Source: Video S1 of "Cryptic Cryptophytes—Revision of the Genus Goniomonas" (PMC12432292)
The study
The authors isolate goniomonads, small colourless bacteria-eating cryptophyte flagellates without plastids, from freshwater, brackish and marine sites, grow them as single-strain cultures, and compare their form (light and electron microscopy) and 18S rDNA sequences. Goniomonads are known as laterally flattened cells with a more or less truncated anterior end, two flagella arising there, and a transverse band of ejectosomes (extrusive organelles) near that end; a contractile vacuole has also been described close to the band.

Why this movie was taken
Apparently as part of the light-microscopical description of living cells. It is a single greyscale panel centred on one cell. No fluorescent marker or treatment is mentioned. The paper's videos were made in Petri dishes with coverslips, using a 100x oil objective and differential interference contrast; earlier ones used a video-enhanced contrast system. Which system, strain and species this file shows is not stated, and neither are frame interval, playback speed or scale. No structures are labelled.

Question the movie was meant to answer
What do the shape, flagella, visible contents and movements of a living cell look like over time?

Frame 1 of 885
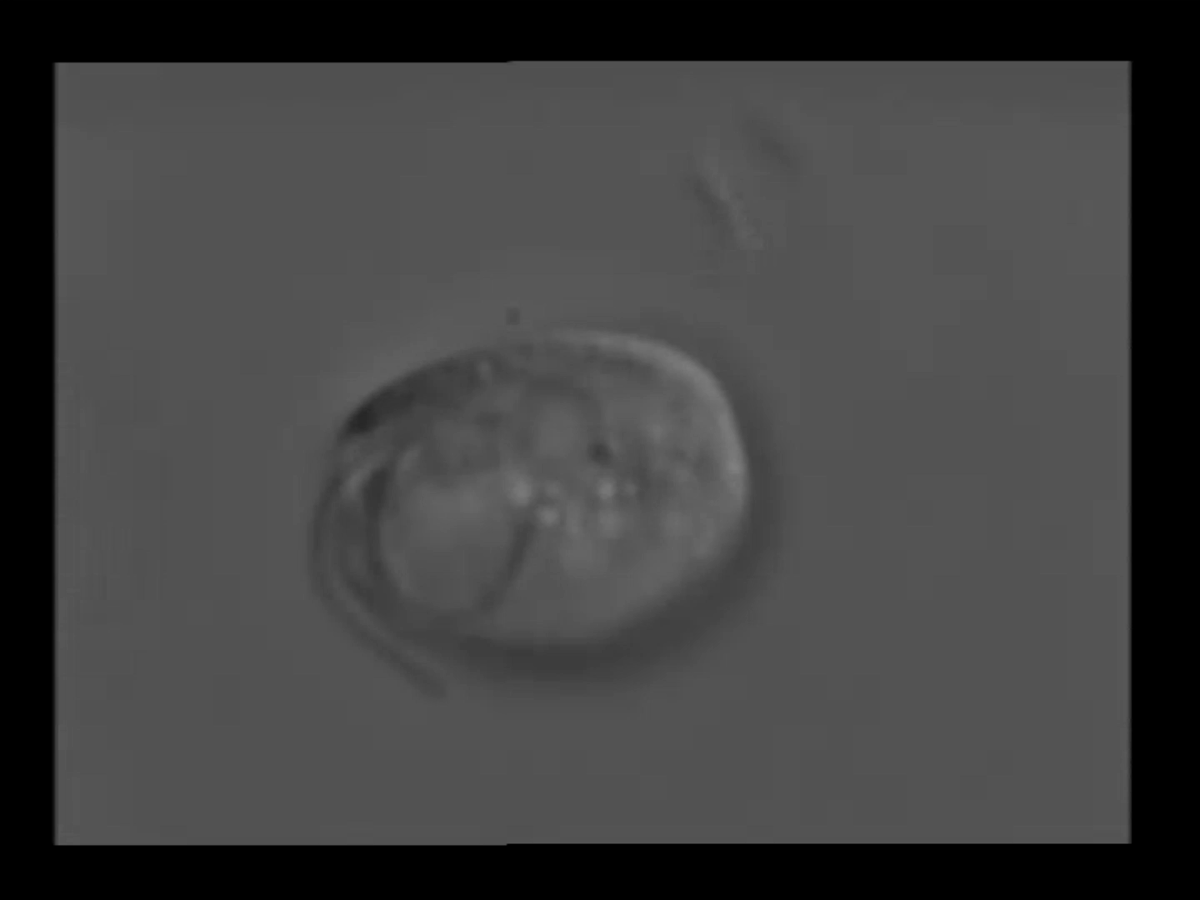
A goniomonad is a colourless cryptophyte flagellate that feeds on bacteria. It has no plastid, so this transparent cell's contents stand out only by differences in refractive index. In goniomonads generally, two flagella arise at the anterior end and serve in movement and prey handling, a transverse row of ejectosomes lies just behind that end, and freshwater forms pump out osmotic water with a contractile vacuole. The recording asks how these parts look and behave in one living, undisturbed cell.

The cell appears to lie on its flat side, with its flagellar end toward the thin filaments that curve round one margin and trail free past the body; these are probably the two flagella, held close to the cell. The dark, curved band just inside that margin is a candidate for the ejectosome row. Behind it, a large, smooth, rounded compartment bounded by a dark line on its far side could be a filled contractile vacuole, though a food vacuole is possible; only a cycle of collapse and refilling would decide. Bright granules in mid-cell are probably food remains or storage material, and a faint rounded body beside them may be the nucleus. The smooth, unbroken outline suggests an intact cell, but one frame cannot show whether the flagella are beating.

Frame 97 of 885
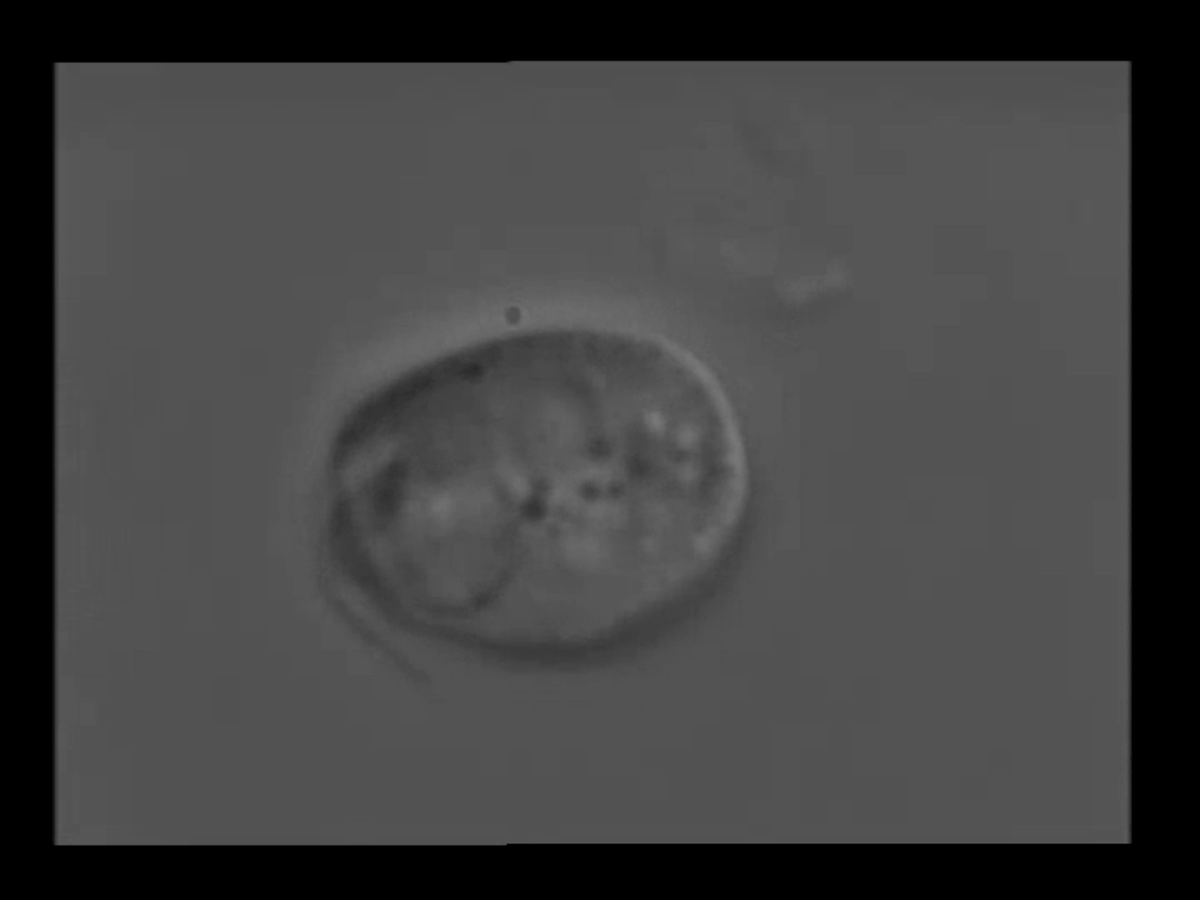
The goniomonad stays parked and keeps its shape, with no sign of swimming or strong internal streaming: its mid-cell granules hold their relative positions. Several turn from bright to dark and others sharpen near the rear margin, but the whole cell changes contrast together, so this is a shift in focal plane and not a sign of digestion or new material.

The large anterior compartment persists, and its far wall now reads as a rounded boundary. Its slightly smaller outline may only be a different optical section, so no emptying can be claimed and the contractile vacuole remains unproven. The dark curved band now reads as a short, dense patch near the flagellar end, which weakens my idea that its whole length was the ejectosome row.

The trailing flagellum keeps nearly the same course, with no sweeping beat evident. Beyond the opposite end, rod-like particles, probably bacteria, turn and shift, one passing close to the cell without visible capture.

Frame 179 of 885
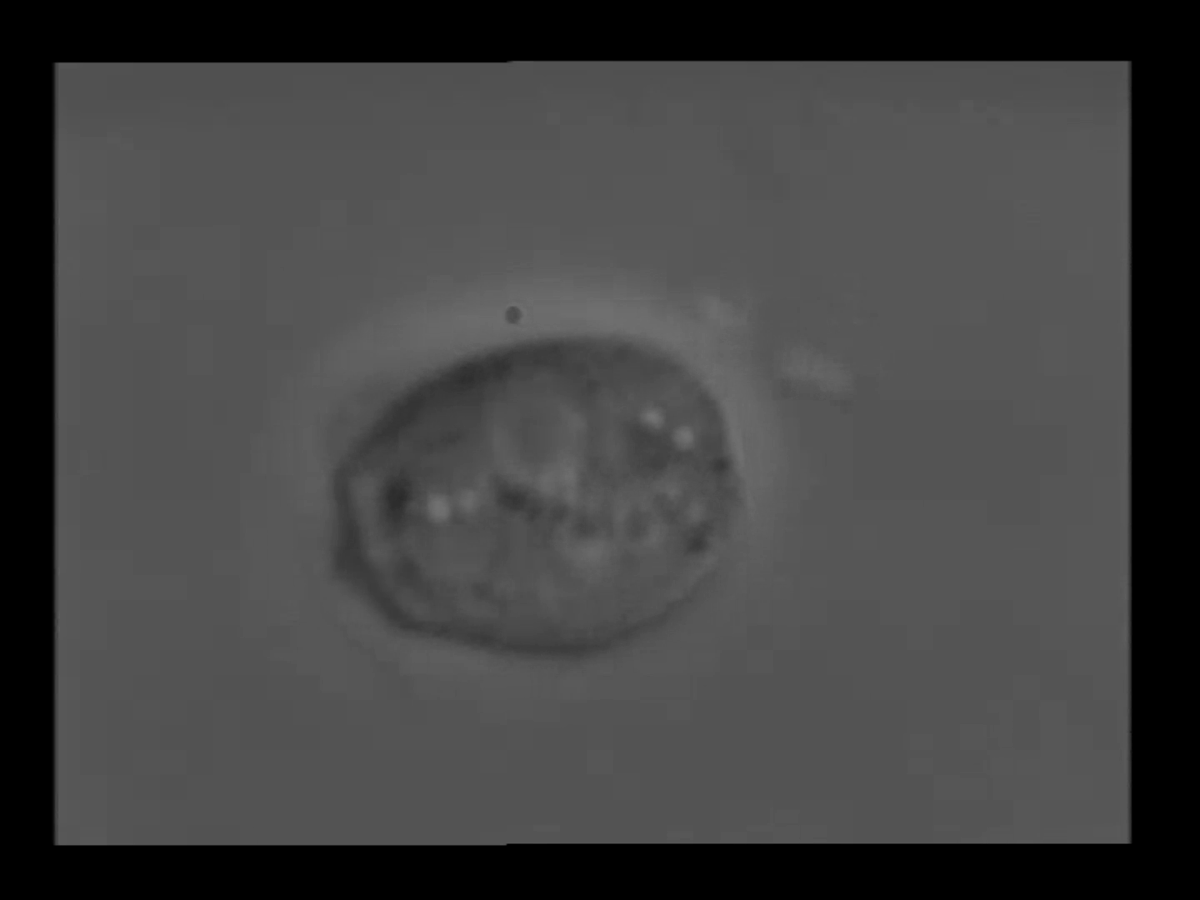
The goniomonad still holds its place and outline, and most of what changes is the depth at which we see it: the trailing flagellum fades as different granules sharpen, so its loss from view is not retraction or a beat.

The rounded wall of the anterior compartment dims early and is almost gone by the end. A contractile vacuole emptying would look similar, but nearby granules are not drawn inward, and the wall fades along with the flagellum, so defocus explains it at least as well. Only its return at this same focus would argue for a pumping cycle.

The faint rounded body in mid-cell now shows a concentric outline with a distinct centre, which strengthens the reading of a nucleus, perhaps with its nucleolus. The dense patch near the flagellar end persists through the focus change, so it is a real, fairly thick structure, still compatible with ejectosomes. The angular corner beside it fits the truncated anterior.

Two small particles, probably bacteria, jostle off the rear margin. The nearer one shifts back and forth and blurs but is still beside the cell at the end; neither is captured.

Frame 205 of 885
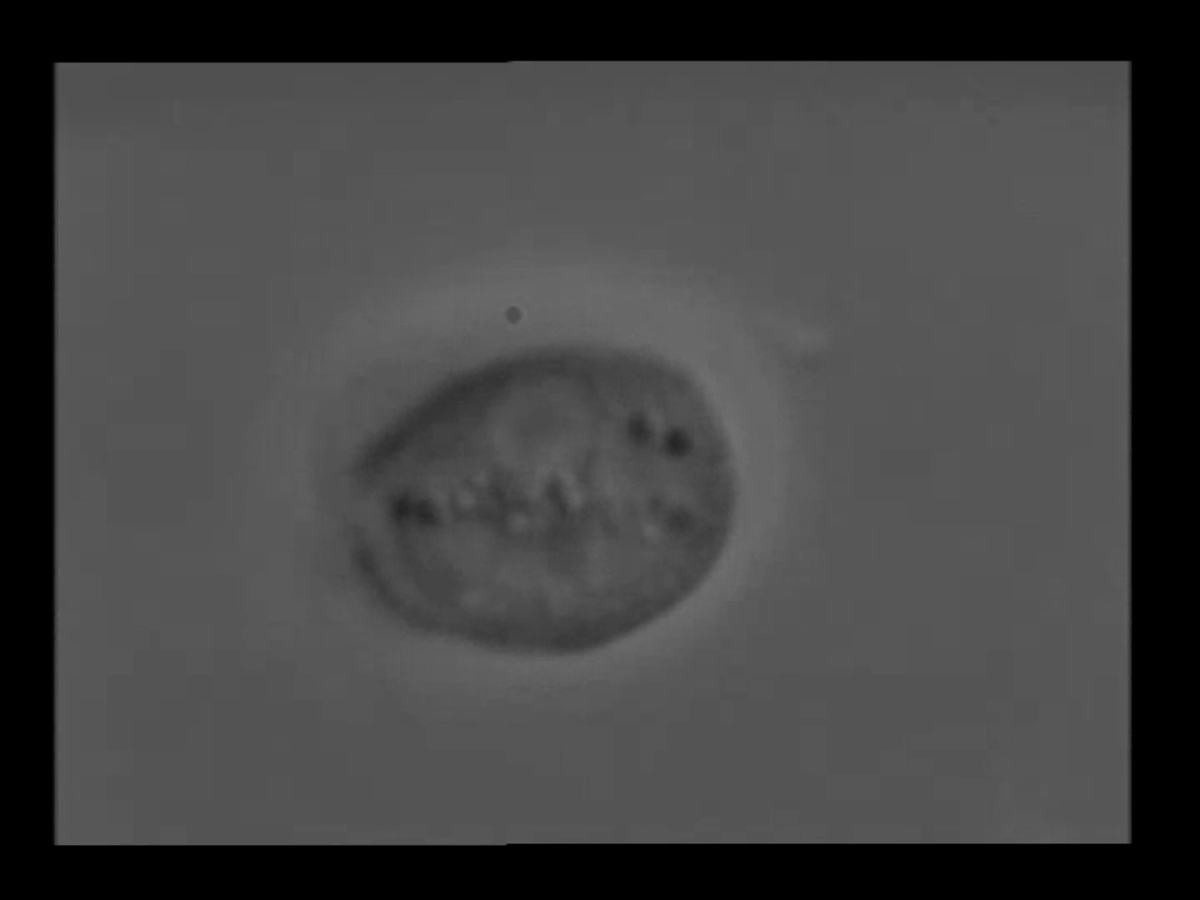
The goniomonad remains parked while we look through another depth of its body. Its paired rear granules switch abruptly from bright to dark without changing position, and the margin broadens at the same time, so this is optical rather than granule release or digestion. Granules now resolve in an irregular line from the flagellar end through mid-cell. They are probably food remains or storage bodies, and a lengthwise line does not match the transverse ejectosome band.

The anterior outline now breaks into a pale gap between two lips. This could be a section through the depression where flagella emerge in goniomonads, but defocus of a thin edge would look similar. The angular corner has faded, so it is weaker evidence for a truncated anterior than I suggested. The dense patch now looks like two neighbouring bodies, so it may not be one thick structure.

The probable nucleus stays put, and the anterior compartment has not clearly returned, so pumping remains unproven. A probable bacterium turns and fades behind the cell, uncaptured.

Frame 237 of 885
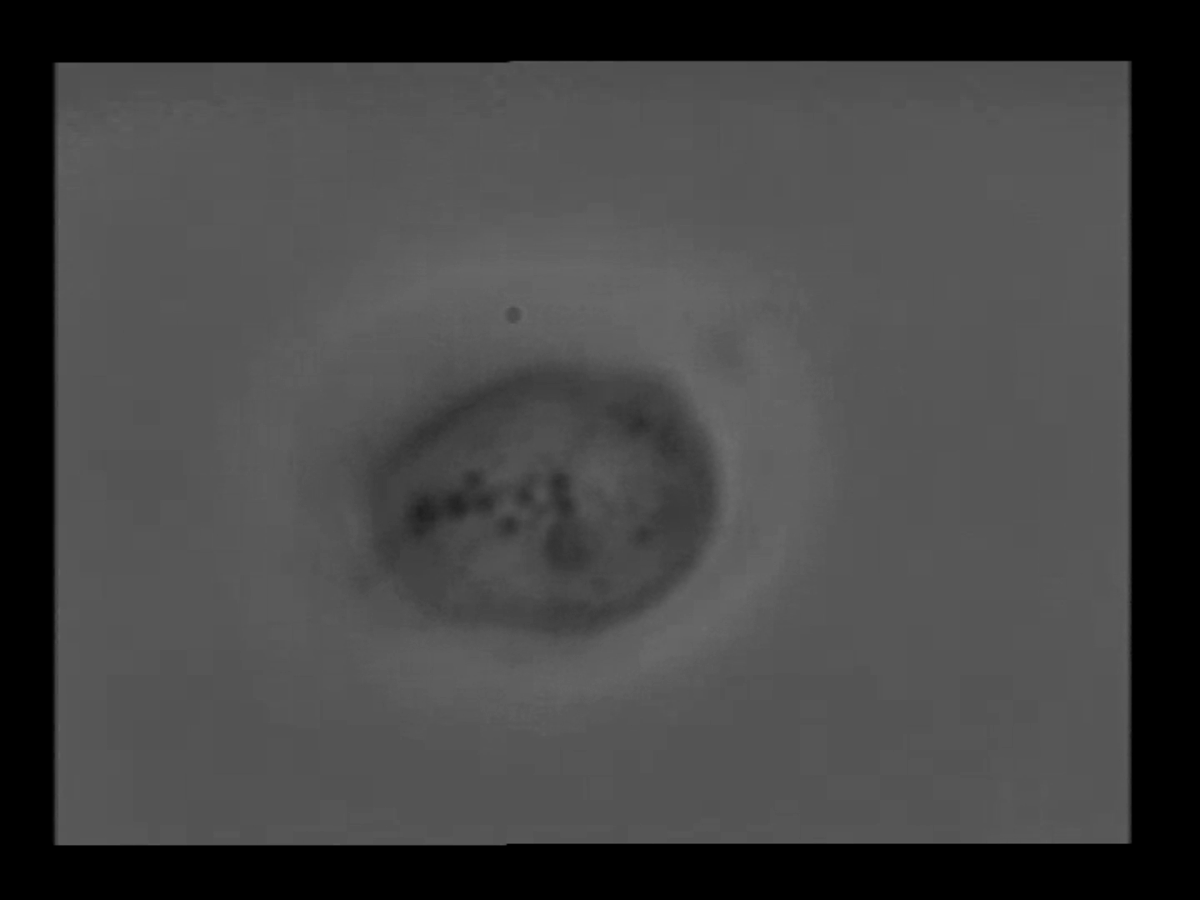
The goniomonad stays parked, and the new focal depth separates its contents into layers rather than showing them move. The paired rear granules and the probable nucleus fade together, while a row of compact granules sharpens from the flagellar end to mid-cell. The outline also narrows, as expected nearer one face of a tapering cell, so real contraction need not be invoked.

Beside the mid-cell granules, a larger rounded body gradually darkens. Its faint shadow was already there, so it did not form now; it is probably a food vacuole or dense storage body. A pale area behind the row could be a vacuole, but it appears only with refocusing and shows no filling cycle.

The dense anterior patch now looks like the front of this lengthwise row, which weakens my ejectosome-band reading. The gap between the lips blurs away, so it cannot be called an opening that closed. A probable bacterium lingers off the rear margin and blurs, with no capture visible.

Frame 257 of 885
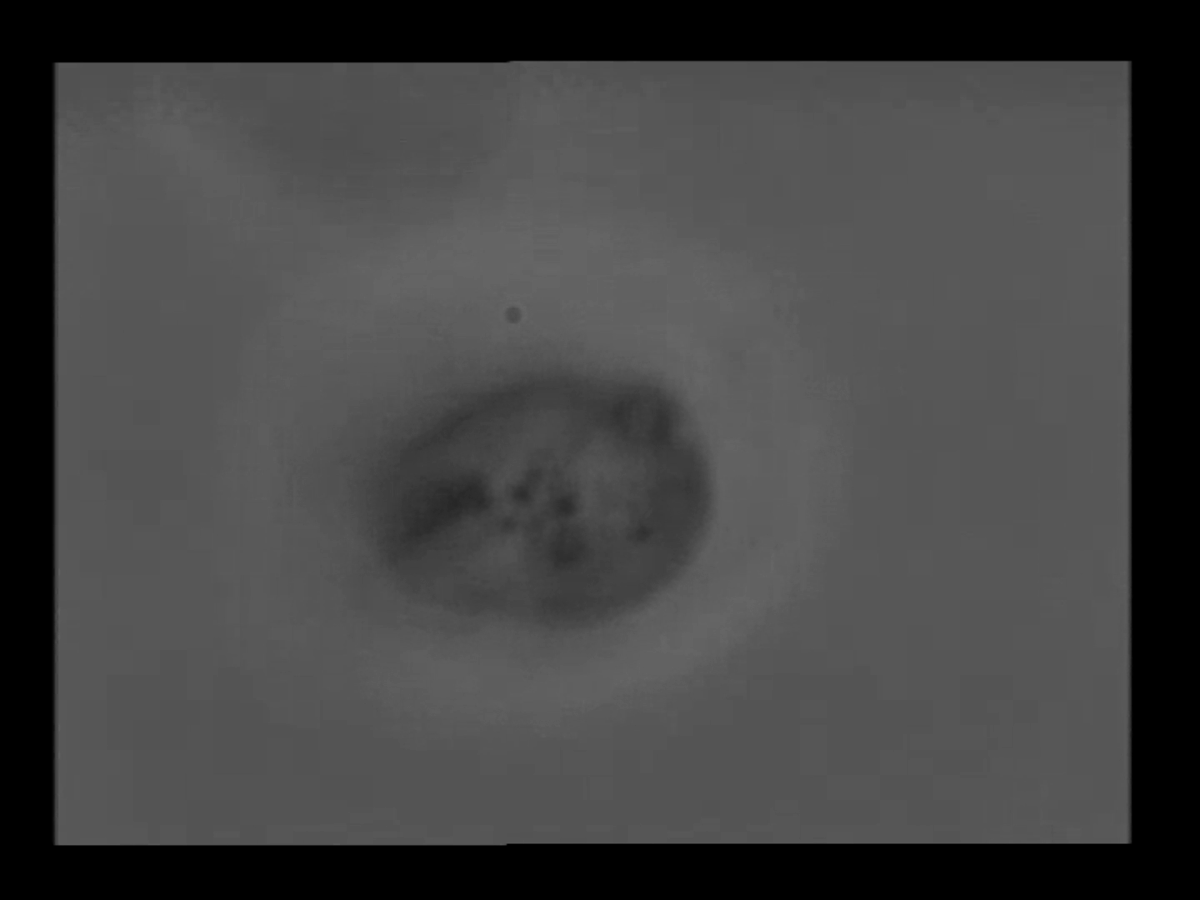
The goniomonad stays attached or resting in place, and a new optical level brings out structure at both ends of its body. Toward the presumed flagellar end, the separate granules merge into one dense oblique bar while mid-cell granules stay distinct. The granules keep their positions, so they are probably blurring together rather than fusing. The bar could also include a deeper structure such as the wall of an anterior depression; it does not yet show the separate units expected of an ejectosome row.

At the opposite end, a small rounded body with a darker rim gradually emerges in one corner, and the margin there looks slightly raised. It could be a vacuole against the cell surface, but it follows the refocusing, so neither filling nor expulsion can be claimed. A contractile vacuole here would make me question which end is anterior, since in goniomonads it has been described near the ejectosome band.

Late in the interval, a broad blurred shadow enters beyond the cell, probably another cell passing at a different depth. The goniomonad shows no visible response.

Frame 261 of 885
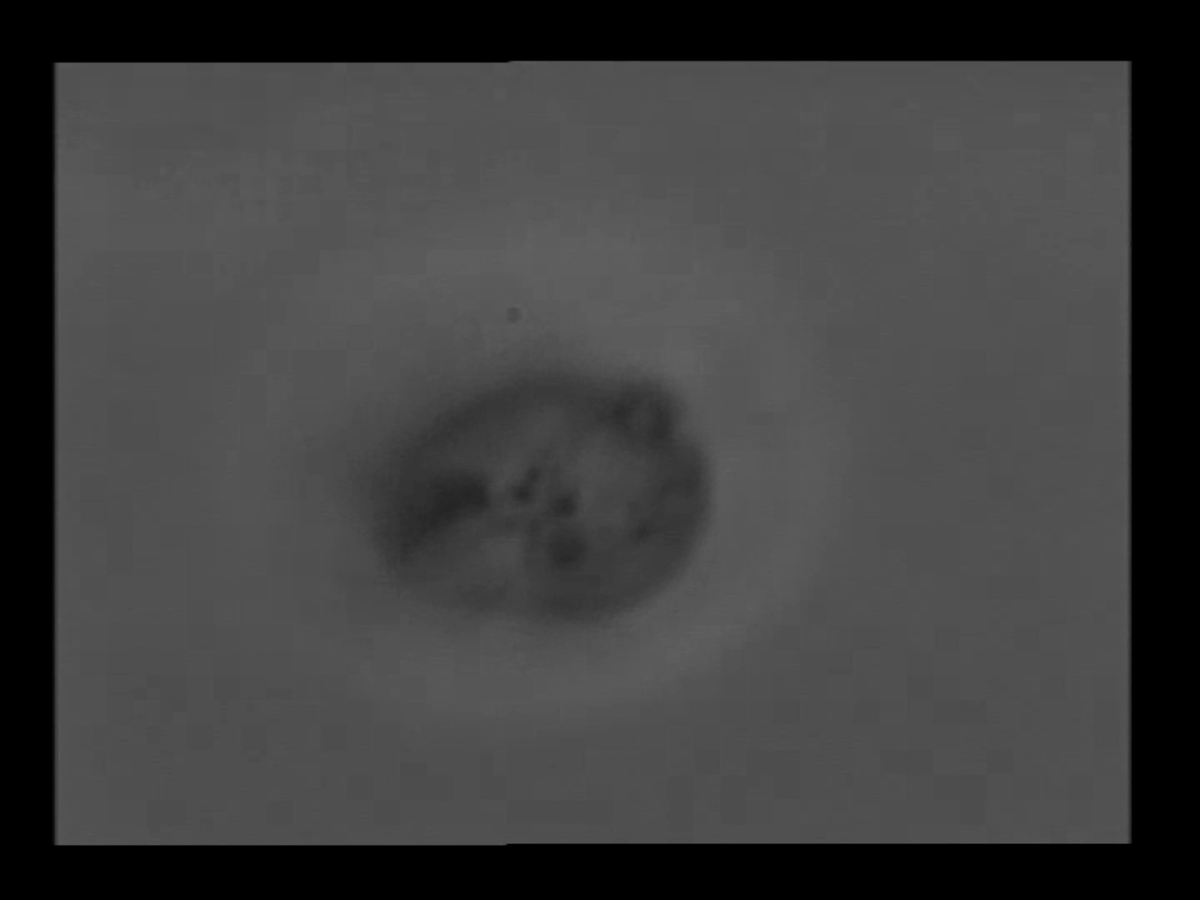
The goniomonad stays at rest, with no detectable change in its shape or in the arrangement of its mid-cell granules over these few frames. The small rounded body at the corner opposite the presumed flagellar end now shows a paler centre inside a more complete dark rim. This fits a fluid-filled vesicle just under the surface better than a solid granule, but its size hardly changes and the focus is still shifting, so neither filling nor discharge is shown. A contractile vacuole remains possible, and the doubt about which end is anterior stands.

The larger rounded body in mid-cell also looks darker, but cell and background darken together across most of the field, as in an exposure change, so this reports nothing about its contents. It does not move, and a food vacuole or dense storage body still fits.

The blurred shadow beyond the cell shifts along and fades within these frames, as a swimmer leaving would. The resting cell shows no visible response.

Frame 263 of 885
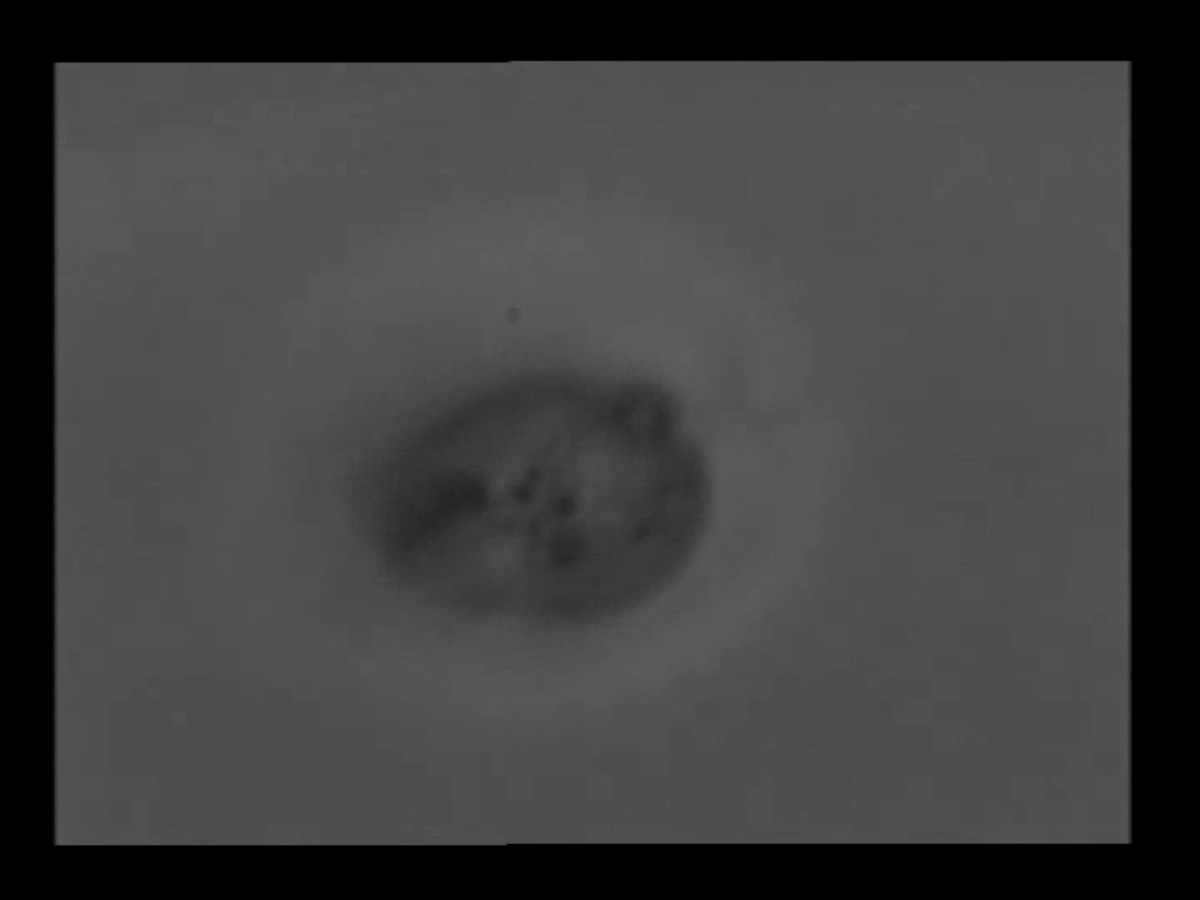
The goniomonad did not visibly change over these two frames: its outline, its mid-cell granules and the dense oblique bar near the presumed flagellar end all stay in place. The rounded body at the opposite corner keeps its dark rim, paler centre and size, so it neither fills nor discharges. That does not argue against a contractile vacuole, because so short an interval could fall within a slow filling phase.

The margin beside this body looks slightly more indented, making the body stand out a little more as a bulge. A vesicle pressing against the cell surface would look like this, but the difference is small enough to come from continuing refocusing. Very faint marks lie in the medium just outside that corner. They are too weak to call a flagellum, though a filament emerging there would bear directly on which end is anterior.

